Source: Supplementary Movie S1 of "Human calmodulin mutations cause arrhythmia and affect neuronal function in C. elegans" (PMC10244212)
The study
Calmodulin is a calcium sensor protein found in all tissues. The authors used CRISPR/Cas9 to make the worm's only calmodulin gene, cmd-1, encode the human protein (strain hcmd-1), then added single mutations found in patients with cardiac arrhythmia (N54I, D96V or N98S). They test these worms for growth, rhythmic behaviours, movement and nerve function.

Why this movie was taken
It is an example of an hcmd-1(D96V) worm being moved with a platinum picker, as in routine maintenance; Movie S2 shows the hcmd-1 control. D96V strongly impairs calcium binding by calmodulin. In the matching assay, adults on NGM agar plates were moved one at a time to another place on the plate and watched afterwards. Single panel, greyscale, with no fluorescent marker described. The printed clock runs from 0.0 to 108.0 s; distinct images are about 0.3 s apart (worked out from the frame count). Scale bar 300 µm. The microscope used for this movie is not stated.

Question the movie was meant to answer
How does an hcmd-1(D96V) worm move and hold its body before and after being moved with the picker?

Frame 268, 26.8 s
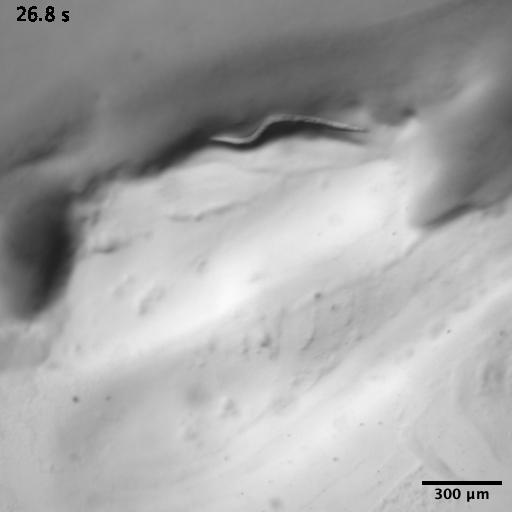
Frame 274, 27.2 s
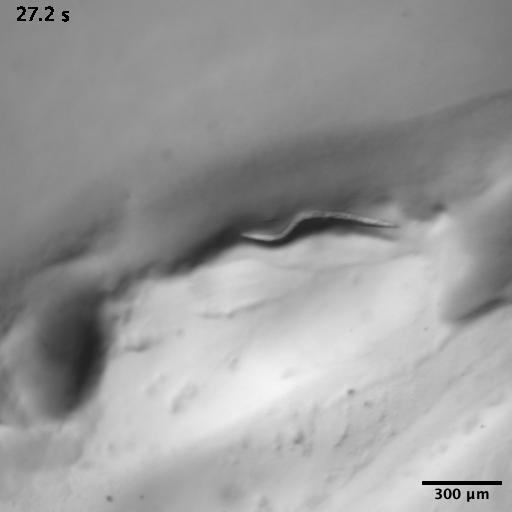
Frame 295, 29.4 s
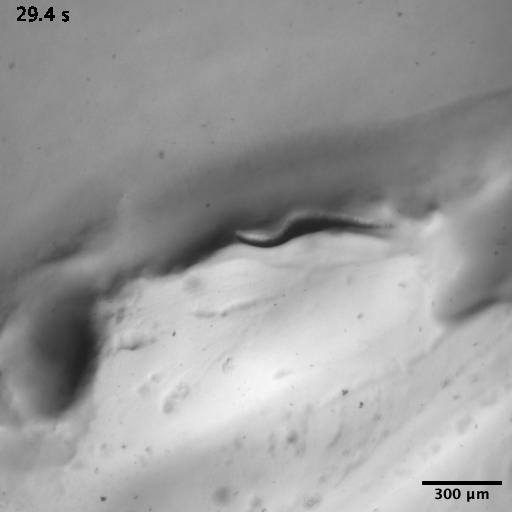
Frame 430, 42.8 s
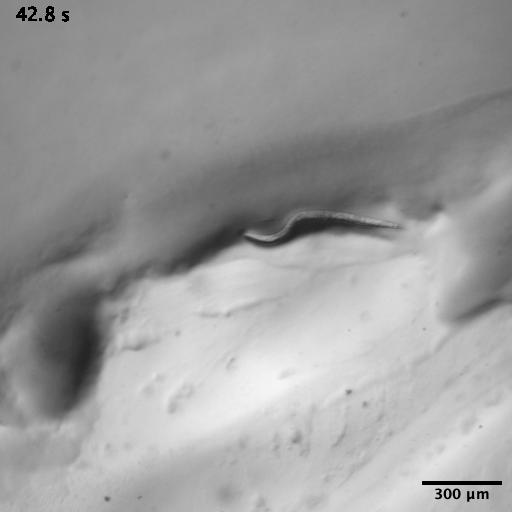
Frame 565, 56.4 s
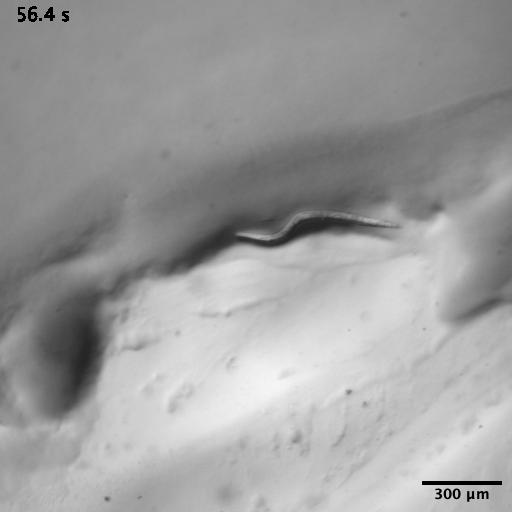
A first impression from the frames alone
The head stays active while no bend is passed to the body. Seen: the head nods and is briefly pulled back from the first moment after release, with nearly two direction changes per second around 58-70 s. That is about as often as before the pick, but the movement is much smaller and less regular. The two main body bends stay fixed in shape and place. Inference: the head rhythm runs but is uncoupled from the body wave, so this is neither paralysis nor a sleep-like shutdown that also stops the head. Small bends may fall below a stretch threshold for the next segment, B-type neurons may be blocked, or opposing muscles may be co-contracted and too stiff to bend.

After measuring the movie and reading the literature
Worm's body stays put while its head moves
In one worm with a human heart-disease calmodulin mutation, the trunk hardly moved sideways for nearly a minute after handling while the head tip kept swinging, but the trunk also slid back along its own track six times, and an untouched control worm showed the same two kinds of movement.

What speaks against the finding comes first. It said that after handling, the head rhythm of a calmodulin D96V worm runs on but is uncoupled from the body wave. The control worm should then not show a moving head on a still trunk. It does. Before it is touched, the hcmd-1 worm sweeps its head for three seconds while the trunk moves 6 µm or less, then slides backward about 30-50 µm with its outline nearly kept. My first check of that movie called the body still throughout; the method failed a known-shift test and I replaced it.

The basic picture in the D96V movie is real, in the one worm available. In 5 of 5 slide-free windows, sideways motion is 2.4-5.8 µm at the head tip and about 1 µm or less along the trunk. Before the pick the same worm sends clear bends from head to tail. The claimed matching head rate is not supported: raw direction changes are close to what jitter gives, and thresholded ones fall to 0.6-1.7 per second.

The trunk is also not simply fixed. Pigment texture shows six tailward slides of 14-65 µm between 42 and 79 s; five returned to within about 5 µm of the start and the sixth led into crawling away. Agar beside the worm moved no more than 2.2 µm. In a worm lying in its own groove, bends stand still in the dish while the body passes through them, so a fixed outline cannot show that no bend was passed. Before about 42 s the trunk was nearly motionless.

What remains different from the control is the length of the pause after the pick: nearly a minute here, against crawling out within seconds. That is one worm against one. The paper supplies the numbers: cramp in about half of 75 D96V worms and in none of the other strains (Fig 5A). The likeliest account is that cramp, with ordinary small head movements and short pull-backs continuing. The cramp itself is inferred: onset is hidden under the picker, no whole-body shortening was measured, and muscles and neurons were not imaged. Trapping against the agar ridge, or an ordinary pause, remains possible.

Head mobile with body immobile, and rocking without net travel, are already described in RIS-defective worms (PMC7252393), and a moving front with a paralysed rear in drug-treated unc-49 worms (PMC6200019). New here is only a description of one worm. Many D96V and control worms filmed on flat agar from the moment of release would decide it.

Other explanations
(a) Ridge, film or food trapping, about 17%: for, it lies at the foot of an agar ridge and slides return to one place in 5 of 6; against, it leaves the same spot unaided, and the other four strains had no cramps when handled alike.
(b) Ordinary pausing with head movement and short reversals, no cramp at all, about 13%: for, the control shows both elements; against, the pause follows the pick and lasts nearly a minute, unlike the control after its pick.
(c) Failure of bend transfer (B-type neurons or stretch sensing), about 6%: for, no sideways wave behind the head tip; against, small irregular head swings with a still trunk also occur in the control, and bends travel before the pick.
(d) Sleep-like arrest with head spared, about 7%: for, such a state and rocking are described in RIS-defective worms; against, quick onset and end; arousal not tested.
(e) Tracking or codec artefact, about 2%: slides are visible at head and tail, agar is still.

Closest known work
Nearest: PMC10244212 (opened), same movie; reports the cramp. Left as new: only the description that the head tip moves and the trunk slides and returns in this one worm.
PMC7252393 (opened): 'body immobile but head mobile' as a scored state, and rocking with no net travel, in aptf-1 worms; same picture, different (sleep) context.
PMC6200019 (opened): drug-treated unc-49 worms with head bobs and paralysed posterior, unc-43 with full-body convulsions; bobs there are in-out, induced by drug.
PMC2787625, PMC7930185 (opened): acr-2(gf) spontaneous shrinking; front and rear can convulse separately after cord lesion.
PMC5780042 (opened): head and tail rhythms decoupled by engineered inhibition; the tail keeps oscillating, unlike here.
Other search hits were seen as abstracts only.

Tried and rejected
S2 patch correlation: failed the known-shift test, withdrawn. Its S1 agar version was replaced by a tested method. Fixed-box S2 tracking hit its 30 µm search limit, replaced by following. S2 standard-deviation map is affected by lighting change. Head SD for 58-70 s and its 0.25 Hz spectral peak: contaminated by a slide, withdrawn. Raw head turning points: uninformative. First pre-pick skeleton broke up. S2 head-tip tracking stuck at the box edge, so no control head amplitude is given. Front-to-rear delay 0.04-0.22 s: near one sample, not claimed. Front tracking failed in the 69.0 s slide and was mixed at 43.8 s. Head sideways position against trunk slide: r -0.16, which speaks neither for coupling nor usefully against it.

